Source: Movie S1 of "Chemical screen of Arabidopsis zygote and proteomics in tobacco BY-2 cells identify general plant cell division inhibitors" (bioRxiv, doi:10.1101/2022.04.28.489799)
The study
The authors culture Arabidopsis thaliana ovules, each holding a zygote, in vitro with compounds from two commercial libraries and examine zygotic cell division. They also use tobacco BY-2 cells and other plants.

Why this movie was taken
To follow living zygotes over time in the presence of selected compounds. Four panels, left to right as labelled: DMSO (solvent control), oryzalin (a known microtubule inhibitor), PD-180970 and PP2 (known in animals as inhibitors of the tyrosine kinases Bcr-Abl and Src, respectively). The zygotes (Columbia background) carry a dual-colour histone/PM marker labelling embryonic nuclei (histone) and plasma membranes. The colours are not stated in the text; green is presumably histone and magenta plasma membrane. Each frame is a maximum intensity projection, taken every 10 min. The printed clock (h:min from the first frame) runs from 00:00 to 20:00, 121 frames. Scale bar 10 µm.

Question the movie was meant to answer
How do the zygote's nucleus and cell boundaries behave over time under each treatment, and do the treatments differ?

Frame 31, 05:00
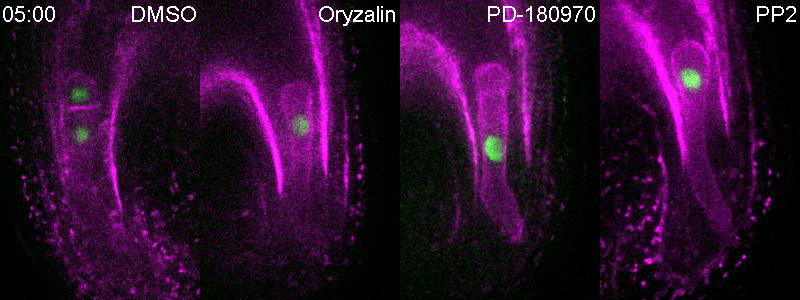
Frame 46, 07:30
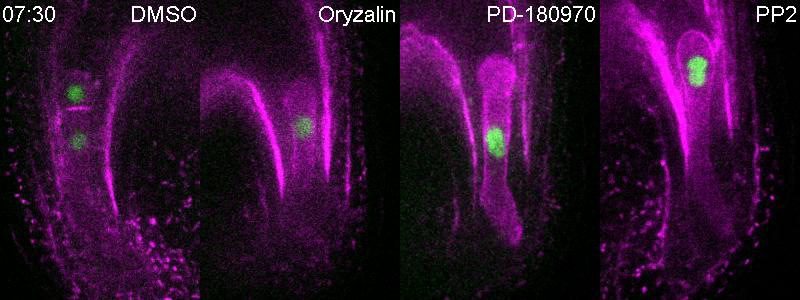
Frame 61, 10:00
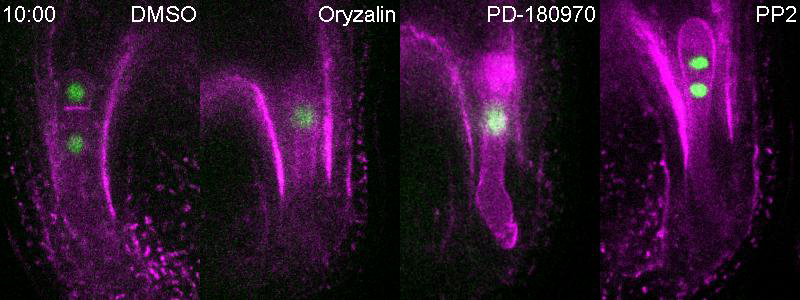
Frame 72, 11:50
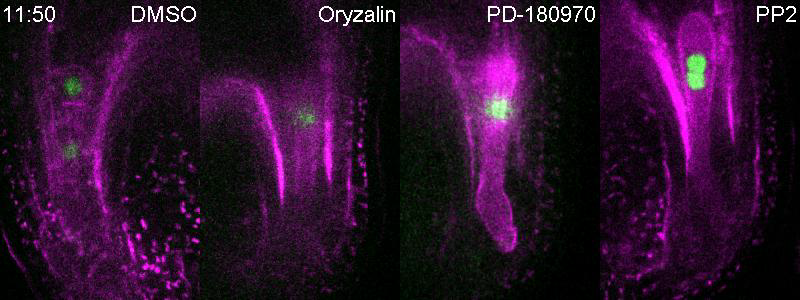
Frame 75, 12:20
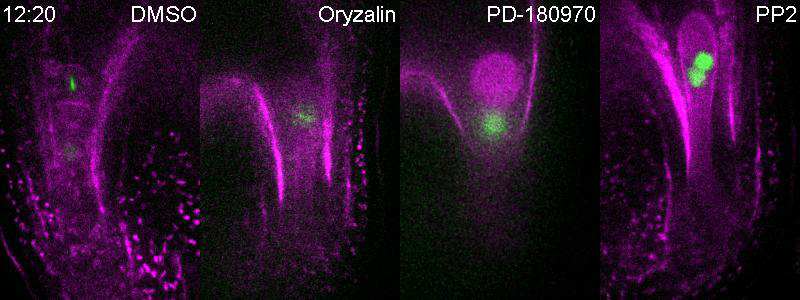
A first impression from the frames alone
Two separate nuclei in one cytoplasm condense together and pool their chromosomes on a single plate. Seen: after the first failed cytokinesis, two round nuclei move apart along the cell axis from about 08:20 and condense at 09:30. By 09:40 they are replaced by one transverse plate, broader than the first one, which splits into two sets by 09:50. Established: nuclei sharing a cytoplasm often enter mitosis in synchrony. Inference: the spindle machinery merged both genomes on one axis within about 10 min although the nuclei lay apart beforehand, so each daughter set should be tetraploid. Spindle function tolerates PP2 while wall formation does not, so the defect lies after anaphase.

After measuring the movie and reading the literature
Two nuclei in one zygote divide as one
In one Arabidopsis zygote that PP2 had stopped from building its dividing wall, two separate nuclei condensed together about nine hours later, were replaced by what looks like one shared chromosome plate, and gave just two new nuclei, which would carry twice the normal chromosome number if the pooling was complete.

This rests on one zygote, and the decisive tests (z-stack, spindle marker, centromere counts, more cells) cannot be run on the material given.

A plant cell that fails to build its dividing wall is left with two nuclei in one cytoplasm. The movie follows what happens next in one Arabidopsis zygote treated with PP2. The first mitosis is normal up to anaphase: a plate at 00:30-00:40, two sets at 00:50. No cell plate appears; the membrane signal between the nuclei stays flat, while the same measurement in DMSO finds a line twice as bright as its surroundings. The nuclei drift together. From about 02:30 to 05:10 they look like one body; two are seen again from 05:30, so they were probably stacked in depth, though a joined pair cannot be excluded for that period.

The nuclei then move apart, from 6.5 µm at 08:10 to 11.5 µm at 09:20, with a clear gap. Both condense at 09:30. At 09:40 one transverse plate lies between their former positions, and at 09:50 there are two sets, not four. The frames run on smoothly, and no other chromatin body remains. The plate has about twice the area of the first, whereas in DMSO the second plate is no larger than the first. Clipped green inflates this ratio, and the nuclei were already large and bright beforehand, so size is weak support for ploidy. The time from plate to plate, about nine hours, is close to the DMSO apical cell's 9.7 hours. Again no cell plate forms.

The observation is confirmed. The best reading, at 83%, is that both genomes were gathered on one plate. Two plates overlapping in depth are the main rival. One spindle, complete pooling and tetraploid daughters are inferences.

Movies S2, S3 and S7 show first mitoses under PP2 and none that I could identify as a second (0 of 3), so repetition is untestable.

The source prints the 09:40 plate in Fig. 1G with a 'spindle' arrowhead, but the text read speaks only of 'two accompanying nuclei or one fused nucleus'; the journal version says the same.

The process is known. In moss, multinucleate cells enter the next division with a single spindle, and polyploid plants result (PMC6433463). Arabidopsis cytokinesis mutants carry polyploid nuclei in embryo cells (PMC4712874). What is left as new is one live example in a flowering-plant zygote of two parted nuclei becoming one plate. That PP2 spares the spindle and blocks the wall is the authors' own conclusion.

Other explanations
1. The nuclei had fused, or stayed joined, before mitosis. For: single-looking 02:30-05:10, valley/peak mostly 0.85-0.99 to 08:10 (partly a result of clipping), and the paper's phrase 'one fused nucleus'. Against: two bodies from 05:30, fully parted at 09:20 with valley 0.00. 5%.
2. Two plates overlapping in depth or side by side, segregating in parallel. For: projection, tilt, clipped and wider plate. Against: each nucleus would have to move about 5 µm to the same level within 10 min; even width without a gap along the plate (limited by clipping); two sets, not four. Overlap in z is not excluded. 10%.
3. Only one nucleus divided, the other lost or out of the stack. Against: no third body, integrated green at 09:50 is 92% of 09:30. 1-2%.
4. Splice. Against: continuous frames. <1%.
H2B-GFP is WOX2-driven and rises through the movie, so its intensity is no DNA measure.

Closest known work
Nearest, opened: PMC6433463 (passages): moss Physcomitrella; after cytokinesis failure from SKA1 depletion, 10% and 25% of multinucleate apical cells (n=43, 25) carried out the next division by forming a single spindle; polyploid plants regenerated. Same: separate nuclei, one spindle, live. Differs: moss, RNAi, missegregation; tubulin was imaged there and not here. What is left as new: one live example in a flowering-plant zygote under a drug, with the two nuclei clearly parted beforehand.
PMC4712874 (opened, passages): Arabidopsis embryo cytokinesis mutants (including TIO) with multiple, polyploid nuclei; outcome, not route, in the passages read.
PMC9971157 (opened, passages): journal version; same sentence and legend.
PMC3728435 (opening of abstract only): plant syncytia with spaced nuclei.
Lead from memory, not tested: caffeine-induced binucleate onion root cells with synchronous and fused mitoses; no open copy found.

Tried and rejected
Integrated H2B-GFP as a DNA measure: rejected (rises about threefold, clips, dips at metaphase in both mitoses). Plate and daughter size as proof of ploidy: kept only as weak support because of clipping and brightness. Search for two plates by column width and in the red channel: no gap seen, but clipped pixels limit it. Second mitoses in S2, S3, S7: none found. Cell-plate test: positive on DMSO, negative in PP2. Size entries where two touching nuclei merged (frames 9-11, 67-71) were not used.

